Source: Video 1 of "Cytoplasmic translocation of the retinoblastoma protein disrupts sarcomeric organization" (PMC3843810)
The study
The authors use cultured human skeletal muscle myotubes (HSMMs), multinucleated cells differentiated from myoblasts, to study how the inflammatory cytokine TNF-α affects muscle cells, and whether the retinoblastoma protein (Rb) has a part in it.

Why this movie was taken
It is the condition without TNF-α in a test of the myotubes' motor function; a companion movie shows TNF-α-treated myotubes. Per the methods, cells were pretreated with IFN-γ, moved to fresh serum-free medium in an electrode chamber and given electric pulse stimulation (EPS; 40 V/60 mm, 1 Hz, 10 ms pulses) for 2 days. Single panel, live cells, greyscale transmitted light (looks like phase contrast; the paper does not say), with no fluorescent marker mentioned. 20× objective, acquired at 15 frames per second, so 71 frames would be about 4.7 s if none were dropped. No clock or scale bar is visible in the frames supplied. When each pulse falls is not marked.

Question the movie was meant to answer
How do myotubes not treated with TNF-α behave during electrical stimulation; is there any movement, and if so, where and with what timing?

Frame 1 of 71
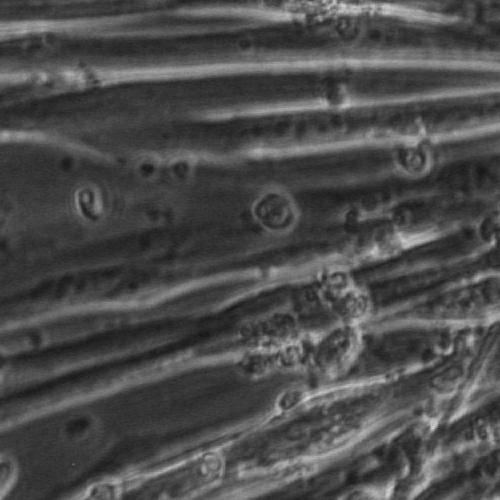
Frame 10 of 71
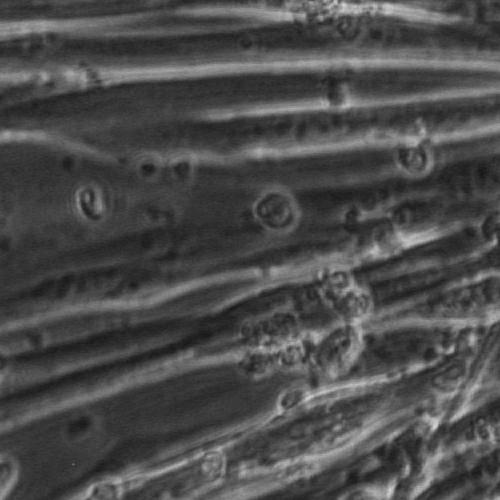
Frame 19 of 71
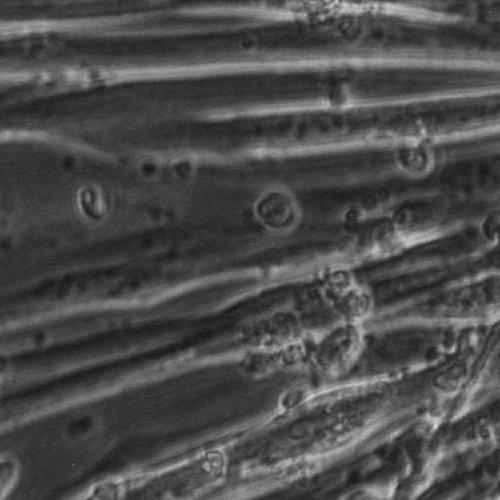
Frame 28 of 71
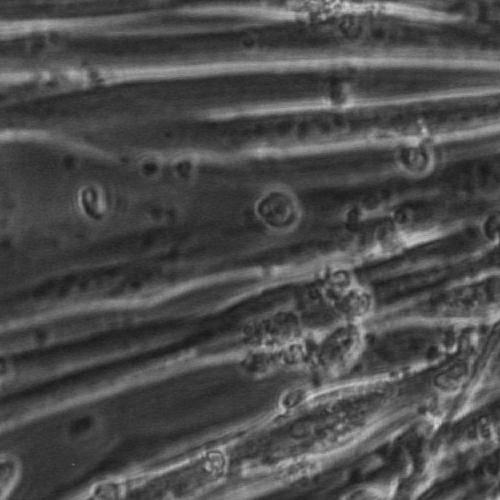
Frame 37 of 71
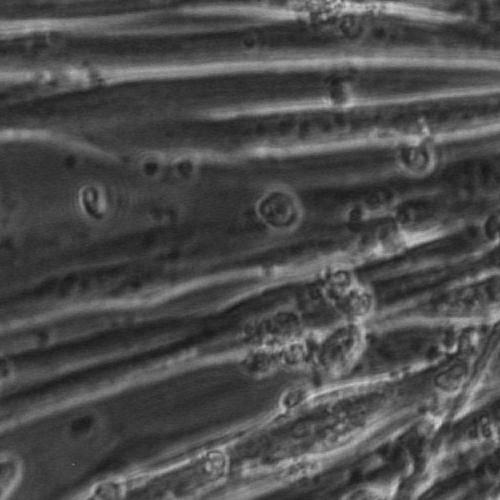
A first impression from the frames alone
Strictly regular, unfading local contraction in untreated human myotubes, with neighbouring regions pulled in opposite directions at the same moment. The earlier frame-by-frame notes record 30 contractions at one per 2.37 frames, with return to the same rest position and no skipped or shrinking beat. Simultaneous opposite displacement of adjacent regions cannot come from stage vibration, focus change or bulk fluid motion, so cells must be generating force. Primary human myotubes are known to contract less readily under stimulation than mouse C2C12 myotubes, so a clean, repeated mechanical response after two days of stimulation is notable. Calcium release and sarcomere function are inferred and were not imaged.

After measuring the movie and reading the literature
Paced muscle-cell twitches, already the movie's reported result
Electrically paced human muscle cells twitch steadily and move neighbouring areas in opposite directions, as this movie was made to show, but too few frames were taken per twitch to count the twitches safely, and the areas do not peak at exactly the same moment.

No pulses-off, fixed-cell or myosin-inhibitor recording exists, and there is one untreated field, so the cause of the movement cannot be tested here.

What is seen is clear. In the untreated field 443 of 576 tiles oscillate at one frequency, 0.4228 cycles per frame, and none do at four control frequencies. Three harmonics of that period explain over 99% of the motion in three tile groups, with no residual large enough for a missed beat.

The movement is local and opposed. With no drift subtraction 114 tiles go right while 75 go left. Tracked directly, small cells beyond the round cell shift 1.96 px right; four sites along the right edge and lower myotubes shift 1.1-1.4 px left; a cell at the left hardly moves. Vibration or drift cannot do this. Many tracked objects are probably passengers, so some myotubes generate force, but not necessarily each region.

Several details go against the first reading. Rest position returns only after removing 8 px of drift. With 2.37 frames per beat, 30 beats is one of several aliases. The paper's 1 Hz and 15 fps would give 15 frames per beat, so the two do not both fit this file. 'Unfading' holds within about 7% for groups, but one site loses 14%. 'Same moment' is approximate: small cells peak at 0.092 cycle and the round cell at 0.066, while seven other sites peak at 0.010-0.043. Delay, slower relaxation and passive drag could not be separated.

In the TNF-alpha movie strong contraction is absent. Only 38 of 576 tiles, in one band, move at the same cycles per frame, at most 0.096 px; four of six tracked patches show little or nothing. A 0.05 px injected oscillation was recovered there. The shared frequency favours pacing over spontaneous beating, but this is one field and transmitted motion is not excluded.

The main result is the authors' own: about 55% of cells beat, against about 1% with TNF-alpha (Figure 3A), and the control lanes of Figure 9C repeat it. The other figures opened show no contraction record. The nearest outside paper, PMC11371365, already maps 1 Hz-paced human myotubes with arrow plots at 60 fps; PMC6695424 measured HSMM motion by difference images and found it poor. What is left is a small timing spread and a trace of TNF-alpha motion, both needing properly sampled recordings with marked pulses.

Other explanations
Stage vibration or camera artefact: about 1%. Against: still regions beside opposite-moving ones; Video 2 quiet patches at noise.
Focus change or lensing as main cause: about 3%. For: sharpness varies 5-13% with phase in moving areas against 0.8% in a quiet one, so some out-of-plane motion or blur exists. Against: mean template correlation 0.96-0.99.
Spontaneous rather than paced beating: about 4%. Against: same cycles per frame in both movies. Not excluded by a pulses-off test.
Field-driven movement of cells without contraction: about 2%. Against: opposite motion, and near absence under TNF-alpha, assuming the same pulses.
True 6.3 Hz beating filmed at 15 fps (concerns rate, compatible with contraction): about 12%. Against: the stated 1 Hz.
For the timing spread: different delay, relaxation speed, or passive viscoelastic drag; not separable. The twitch model hit its bounds and fitted slightly better with time reversed (R2 0.99 against 0.98). Rolling shutter unlikely: phase is not ordered by image row.

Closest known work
PMC3843810 (source, opened): same movie, same beating, scored as percent of cells.
PMC11371365 (opened, passages; nearest): primary human myotubes at 1 Hz EPS, 60 fps video motion analysis with arrow plots; contraction adheres to 1 Hz, fast contraction and slower relaxation, with IGF1. Same kind of result, better sampled, different culture. Left here: only the small phase spread and the sub-0.1 px TNF-alpha motion.
PMC6695424 (opened, passages): HSMM, C2C12 and hybrid myotubes, difference images at 14.4 fps; human-only myotubes contract poorly.
PMC10427763 (opened, passages): velocimetry of single light-driven myotubes; contraction and relaxation times; notes heterogeneity along a cell.
PMC9395423 (opened, passages): contractile human myotubes with EPS.
PMC3534077 (abstract only): about 80% of C2C12 myotubes contract at 1 Hz, for at least 3 h.

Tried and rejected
Whole-frame registration was replaced by smooth cubic drift because whole-frame shifts follow the beats. Dense flow against a median frame was noisy on featureless edges, so key displacements were repeated by template matching. ROI (430,480) failed and was dropped. A twitch-plus-exposure model hit its bounds and could not fix time direction, onset or kinetics. Sharpness dips mainly at phase 0.75-0.95, hinting at a blurred fast upstroke in forward time, which disagrees with the slightly better reversed fit, so no direction is claimed. A Video 2 frequency of 0.405 from median-reference flow was noise-dominated; frame-to-frame flow gave 0.423, but the half-movie estimates there were 0.421 and 0.422, so its frequency is less precise. In a check output, phase signs are those of the complex coefficient; peak positions given here have the opposite sign and agree with a check.

